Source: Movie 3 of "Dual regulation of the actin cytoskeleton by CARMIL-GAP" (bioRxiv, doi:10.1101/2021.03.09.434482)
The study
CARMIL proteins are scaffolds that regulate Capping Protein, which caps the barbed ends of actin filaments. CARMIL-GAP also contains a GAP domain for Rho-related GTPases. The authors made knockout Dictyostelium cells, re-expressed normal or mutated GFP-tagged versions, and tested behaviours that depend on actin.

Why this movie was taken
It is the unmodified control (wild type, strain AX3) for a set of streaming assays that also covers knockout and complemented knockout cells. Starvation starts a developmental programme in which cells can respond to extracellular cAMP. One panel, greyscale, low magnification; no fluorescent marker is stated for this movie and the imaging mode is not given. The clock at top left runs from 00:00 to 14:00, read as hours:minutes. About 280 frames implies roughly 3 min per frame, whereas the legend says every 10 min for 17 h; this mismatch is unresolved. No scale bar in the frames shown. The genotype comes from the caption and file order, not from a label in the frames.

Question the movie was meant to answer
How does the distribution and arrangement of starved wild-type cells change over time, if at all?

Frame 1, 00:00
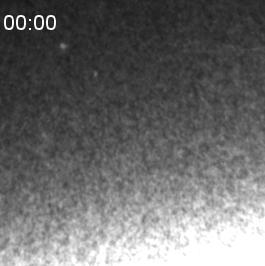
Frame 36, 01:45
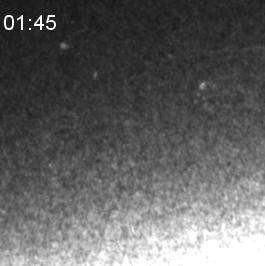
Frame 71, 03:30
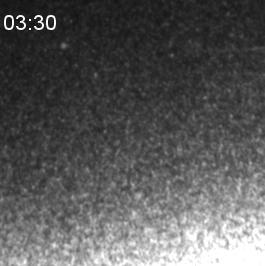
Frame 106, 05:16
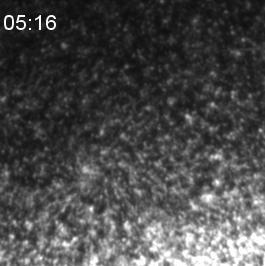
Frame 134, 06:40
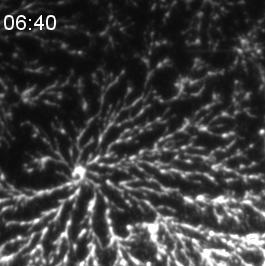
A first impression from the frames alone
Cells pulse collectively for more than two hours before they align. Seen (temporal analysis in the notes, too faint for the contact sheets): broad patches brighten and darken out of step with a rhythm near 6 min from about 02:30-02:45, while radial files appear only around 05:31. Established: cAMP relay gives such optical pulses, and directed migration may need a higher wave frequency. Inference: signalling competence and commitment to move look like separate switches. The same pulsing reportedly starts much later in the knockout movie of this set, so an actin regulator could affect relay onset as well as motility.

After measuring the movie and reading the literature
Amoebae pulse together three hours before gathering
In one wild-type movie, broad patches of starving Dictyostelium brighten and dim about every six minutes for roughly three hours before cells line up into streams, as is already known for this organism's chemical signalling waves.

Starving Dictyostelium relay pulses of cAMP, and the shape change that follows each pulse alters how a cell layer scatters light. The first reader proposed that such pulsing precedes alignment in the wild-type control by more than two hours. In the one wild-type movie the pixels agree. From about frame 47-54 (02:20-02:39) broad patches alternate between bright and dark; by frames 61-90 the pattern correlates about -0.95 with the next frame and 0.9 with the one after. Patches are in antiphase with travelling borders, and a spiral appears where the aggregate later stands. Radial alignment first rises at frame 111 (05:31), and local line coherence agrees. The lead is about three hours.

Sampling limits the reading. The rhythm sits at two frames per cycle, so anything faster than 6 min is folded back and looks slower and reversed. The direct test for that reversal failed in wild type because the early signal is weak. The indirect test came out: after frame 99 the waves round the aggregate appear to run inward, as faster outward waves would. Unfolded, the period shortens from about 7.8 through 6.0 to 4.7 min. This is inference.

"Two separate switches" is therefore not required. The layer coarsens gradually from about the time pulsing starts, and a shortening period could suffice. Ford and colleagues showed this sequence with a cAMP reporter and imposed wave frequency by optogenetics. The wild-type finding is known biology.

The mutant claim must be narrowed. The knockout's rhythm starts later (frames 117-130), but the knockout re-expressing GAP-dead protein oscillates from frame 1, knockout and wild type reached ripple stage in about 5 h, and the rescue clock disagrees with Figure 6 by about a third, by eye. A relay delay is not established.

What is seen in one knockout and one GAP-mutant movie is a rhythm exceeding every frame shuffle in 6 of 6 and 9 of 9 windows, with travel above noise in 5 and 8 of them, while line coherence stays at 0.11-0.16; the three streaming movies reach 0.31-0.53. The paper plots no waves; it shows normal-looking CAR1 and slow, round knockout cells, which may by themselves explain why relay is not turned into streams. Whether the rhythm is cAMP, and how fast it really is, is untested; direction gave conflicting answers in the rescue and CPI-mutant movies. Imaging every 15-20 s with a cAMP sensor in replicate dishes would settle it.

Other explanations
1. Instrumental rhythm (lamp, focus, frame interleaving), <5%. For: it sits at two frames, and static-debris controls are mixed: objects that do not follow their surroundings 3 of 6 (one WT dust spot, Movie 9 fibre early, Movie 10 fibre), objects that do 3 of 6 (one WT spot near the clock, Movie 9 fibre later, Movie 4 scratch). Against: antiphase patches, travelling borders, a spiral at the aggregate, different onsets and frequencies in other movies.

2. 6 min is an alias of 2 min, <5%. Against: 2 min is faster than the 3-4 min maximum firing rate in PMC10027319, and the band climbs to Nyquist from below.

3. The rhythm truly slows after about 05:20, about 15-20%. Against: inward apparent travel and a known shortening period. For: apparent outward travel in some windows of Movie 5 and in Movie 10, and the failed WT reversal test.

4. Separate competence and commitment switches, about 15%. For: the 3 h gap. Against: texture coarsens from about frame 50 and frequency drifts. Net cell displacement is not measurable here: untested.

5. Loss of CARMIL-GAP delays relay onset, about 30%. For: KO onset at frames 117-130 vs WT 47-54. Against: n = 1 each; ripple stage took ~5 h in both; Movie 9 oscillates from frame 1; Movie 5's clock runs about 1.35x ahead of Figure 6, by eye.

6. For the mutants: streaming fails simply because cells are slow and round (Figure 7: KO speed about 45% of WT), with relay intact. Likely, and close to the authors' own motility account.

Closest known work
Nearest: PMC10027319 (Ford, Manhart, Chubb 2023; opened). Same: waves from about 4-5 h, spirals at 5-6 h, collective motion near 6.5-7 h, interval falling from 6 towards 3-4 min; sustained migration below 4.5 min, tested by optogenetics. Differs: cAMP reporter, single-cell tracking, no CARMIL-GAP mutants. Nothing in the WT finding is left as new; what is left is rhythm without streams in one KO and one GAP-mutant movie.

PMC4938087 (2016; opened). Same: dark-field waves as a proxy for cAMP, period about 6 min; latrunculin lengthens it to 7.4 min and attenuates relay. Differs: a drug, not a Rac-GAP or capping-protein regulator.

PMC9270954 (published version; opened by keyword): no wave analysis found.

Abstracts only: PMC6478855, PMC6345914, PMC10865387, PMC6592521. No report of waves in CARMIL-GAP mutants found.

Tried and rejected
Measurements that went against, or failed:
- WT reversal of the demodulated pattern at Nyquist: synthetics separate fold from bounce, but the WT radial signal before Nyquist is too weak (-0.2 to +0.5 px/frame); tile velocities reverse only in upper tiles and inconsistently later.
- Shuffled-frame power test: not significant in WT frames 100-146 (p = 1.0), although the spiral is visible there, so this test misses waves under strong slow movement.
- Radial direction: mixed in rescue (outward, inward at frames ~121-145, then outward) and outward at 0.2 cycles/frame in the CPI mutant. One fold rule for every movie is rejected.
- KO direction about two guessed centres: near zero. GAP-mutant direction: no source to test against.
- KO pattern reversal: 3 of 6 tiles clear, 3 lower tiles not.
- Travelling index at noise level in the last KO and GAP-mutant windows (0.68, 0.66).
- Static-debris control: 3 of 6 objects against, 3 of 6 in favour of common illumination change.
- Onset of Movies 5 and 10 by correlation failed on a noisy baseline.

